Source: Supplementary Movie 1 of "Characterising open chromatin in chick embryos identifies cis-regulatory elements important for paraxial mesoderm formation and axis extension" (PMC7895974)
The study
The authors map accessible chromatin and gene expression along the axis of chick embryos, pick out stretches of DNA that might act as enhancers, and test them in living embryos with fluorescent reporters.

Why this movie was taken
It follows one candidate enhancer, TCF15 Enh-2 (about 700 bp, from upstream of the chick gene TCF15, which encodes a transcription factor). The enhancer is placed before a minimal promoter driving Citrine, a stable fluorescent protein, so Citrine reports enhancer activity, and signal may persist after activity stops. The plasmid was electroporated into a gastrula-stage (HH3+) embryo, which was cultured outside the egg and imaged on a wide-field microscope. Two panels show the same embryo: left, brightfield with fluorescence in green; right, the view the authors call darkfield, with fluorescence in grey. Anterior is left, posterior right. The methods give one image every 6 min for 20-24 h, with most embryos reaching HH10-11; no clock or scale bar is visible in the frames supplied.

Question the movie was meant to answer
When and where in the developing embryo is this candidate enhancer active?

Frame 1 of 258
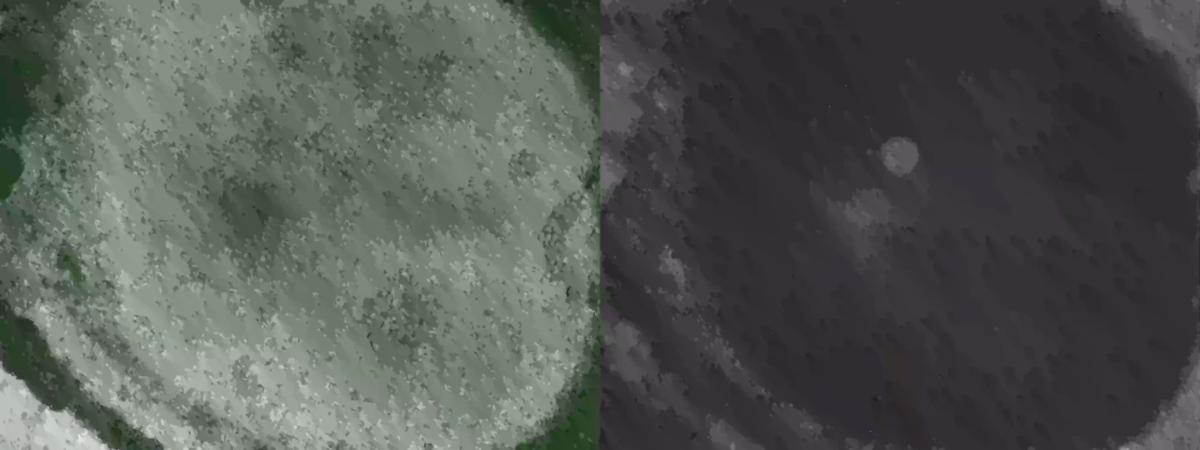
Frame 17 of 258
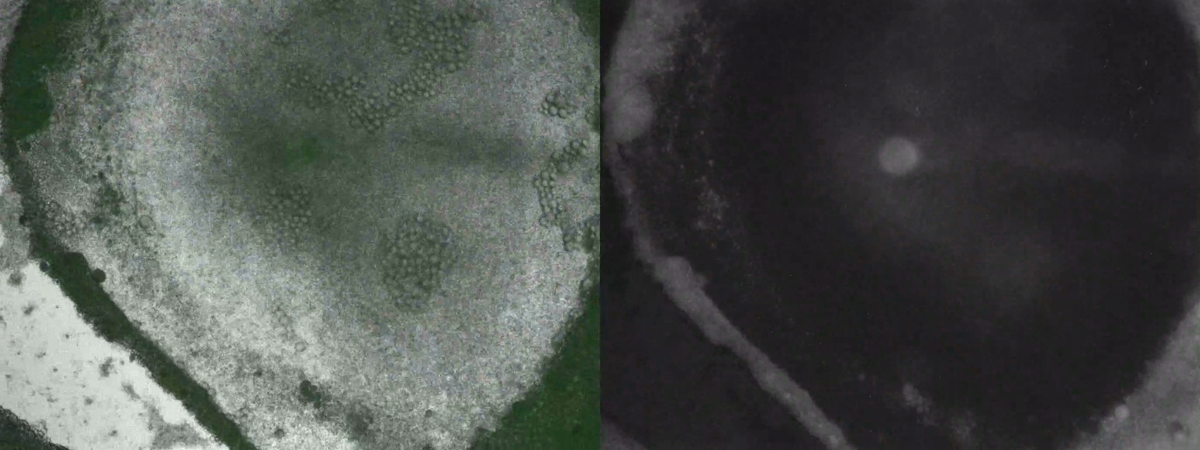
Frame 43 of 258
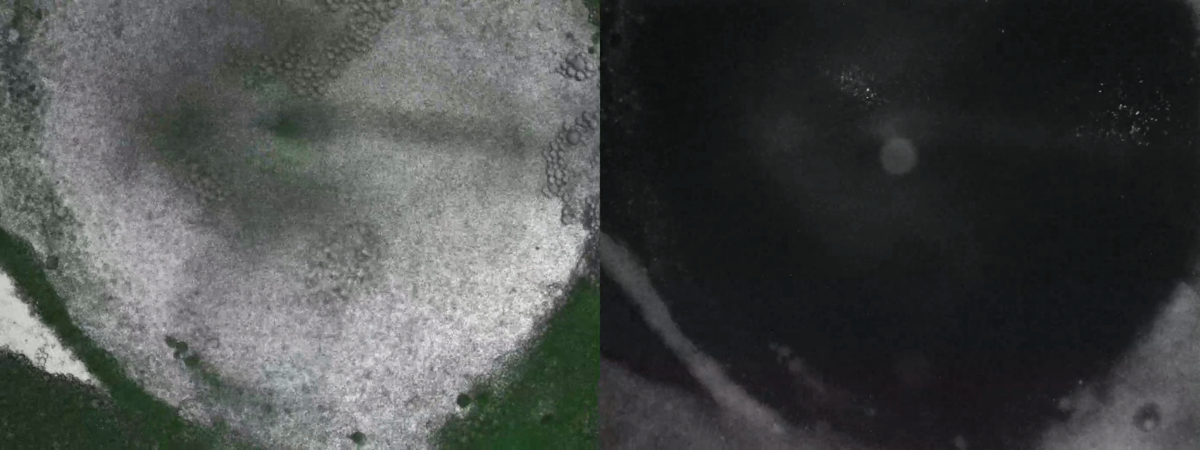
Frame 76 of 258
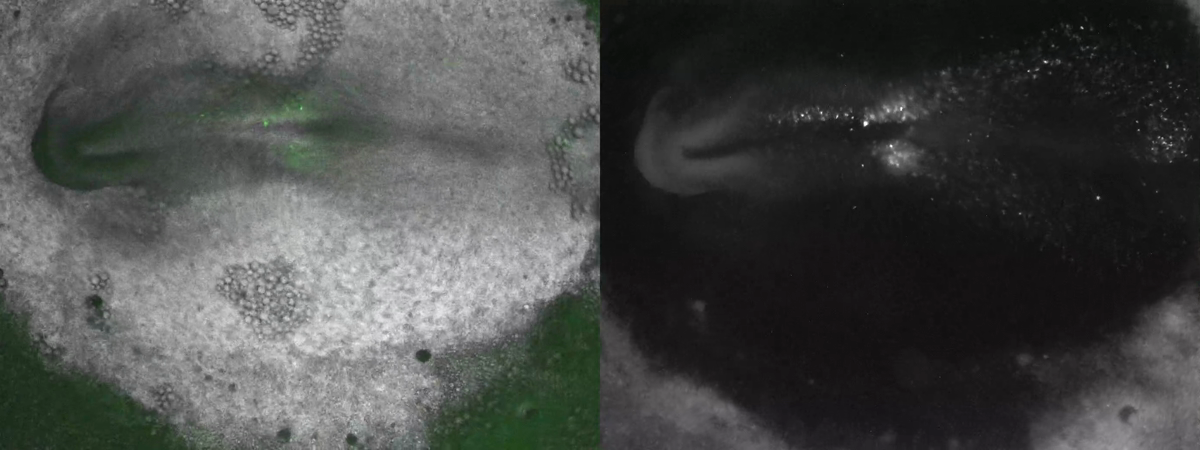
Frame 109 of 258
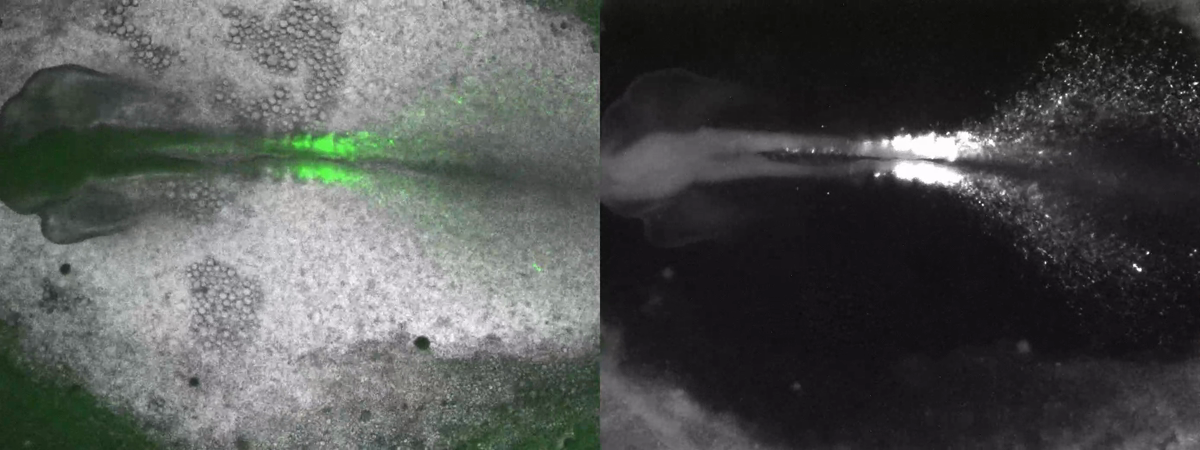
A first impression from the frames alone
Enh-2 reporter appears before probable ingression, in cells converging on the streak. Seen: faint points lateral to the streak brighten by frames 23-43 and move toward it, ending at or on it by about frames 59-76. Known: ingressed mesoderm normally moves away from the streak, TCF15 is best known as a paraxial mesoderm and somite factor, and mouse Tcf15 has also been linked to the exit from pluripotency. Inference: Enh-2 may respond to an epiblast priming or streak-inducing input hours before a paraxial identity is visible. Citrine maturation puts true onset earlier still. Depth is unresolved, and heavily electroporated or dying cells could also be bright.

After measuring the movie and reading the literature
Early reporter cells glide toward posterior primitive streak
In one chick embryo the TCF15 Enh-2 reporter lights up at about stage HH4 in cells that all move in towards the posterior primitive streak, probably before they leave the surface layer; the paper's own supplementary figure already marks this group, and the movie shows neither the cell layer nor the reason the reporter is on.

Not tested first: this movie has no depth, no enhancerless control and no dose marker, and it is one embryo. It therefore cannot prove the cell layer, ingression or the cause of the signal.

What is seen is solid. Single-cell points lateral to the posterior streak, on the first-labelled side, rise from noise at about frames 15-17 to 53 by frame 37, while a blank window stays flat. Relative to the streak axis, 26 of 26 early tracks move inward. They slow near the axis; of 29 kept past frame 59, 18 come within 15 px and none crosses. The group is posterior rather than mid-streak.

The best reading, at about 65%, is that these cells ride the normal epiblast flow to the streak, so the reporter was on before ingression. Tracked chick epiblast converges fastest posteriorly (PMC8260230), and mesoderm leaving the posterior streak first moves laterally (PMC2435575). Late-appearing cells at 60-100 px do move outward, 23 of 24 in frames 68-80. The sharper test came out mixed: in the same frames and at 30-60 px, early cells were 1 inward and 3 outward of 7, against 14 of 18 outward for late cells, and near the axis both tend inward or are mixed. Two opposed layers at one place and time are therefore not demonstrated, and some early cells could already be mesoderm.

A priming or streak-inducing input does not follow. A second group beside the node lights up over the same frames, on the same side, and ends along the neural groove; early activity is not restricted to streak-bound cells, as patchy heavy electroporation with weak basal expression would also give. The MEOX1 movie has no early posterior cells, which argues against general vector leak, but it is one embryo of unknown dose. Known fate maps put posterior-streak cells in lateral plate or extraembryonic mesoderm, so the paraxial label for this first cluster is doubtful; that fits the authors' LPM activity.

The source largely has it: the text describes convergence towards the midline, and Supp. Fig. 5i marks this cluster 'Pm' at +3 h, HH5. What is left is modest: a visible onset near HH4 rather than the stated HH6, and a measured inward motion. A decisive test is an enhancerless plasmid with a co-electroporated ubiquitous reporter, sectioned at HH4-5.

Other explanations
1. Early, non-specific reporter expression in heavily electroporated cells, as the cause of the signal (about 45%; compatible with the epiblast reading). For: two groups light up together on one side, and one ends along the neural groove, so the activity is not confined to streak-bound cells. Against: the MEOX1 reporter, built with the same kind of Citrine vector, shows no early posterior cells in 1 of 1 movies, dose and exposure unknown; RARA-mutant Enh-2 lacks expression in 6 of 6 embryos, scored late only. The authors say other TCF15 peaks gave no Citrine activity, but stage and early imaging are not given.
2. Already ingressed mesoderm drawn toward the midline (about 25%). For: such convergence is known later; anterior spots do it in frames 86-102; the same-time cohort test did not cleanly separate layers. Against: all early cells go inward at HH4-5, when posterior mesoderm is expected to move out.
3. Debris or dying cells (about 5%). Against: gradual brightening, long coherent tracks. Some later dim, which is not explained.
4. Drift, gain or compression artefact (under 3%). Against: axis-relative motion and flat background. Heavy compression makes onset before frame 15 uncertain.

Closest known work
PMC7895974 (source, opened): same cluster figured and called prospective paraxial mesoderm converging on the midline; differs in the HH6 onset and in not naming the layer. Nearest outside paper, PMC8260230 (opened): epiblast tracking from HH4+ shows a posterior-to-anterior gradient of convergence speed with ingression; posterior territories are lateral plate and extraembryonic; TCF15 is used as a paraxial/PSM/somite marker. Same motion, no Enh-2. PMC2435575 (opened): posterior-streak cells form intermediate and lateral plate mesoderm, move laterally, then converge; resembles the late outward cells. PMC7511600 (opened, passages): review of epiblast convergence and outward migration after ingression. Search abstracts only: PMC3256632 (Snail2/Sox3), PMC12463030 (mouse Cdx2 enhancer pre-marked in the streak region). The mouse Tcf15 priming work was not found in the searches, so it stays a recalled lead. Left as new: the measured inward motion and the earlier visible onset for Enh-2 in one embryo.

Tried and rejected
Same-place, same-time opposition of early and late cells as proof of two layers: early cells at 30-60 px are mixed after frame 62, so the claim was narrowed. Close spot pairs with opposed velocity: 284 pair-frames reduce to 43 pairs from 39 tracks, with no null for linking errors and with cells at the axis included, so not used. Brightfield texture tracking dropped: one patch hardly moved while axis and yolk drifted. Darkest-row axis replaced by a fitted line because it hit its search limit. Re-emergence from the streak: 4 of 29 only and 13 leave the field, so ingression is not shown. On the lower side at 60 frames or later the tracks are few and some intervals span zero. A check failed on a coding error.

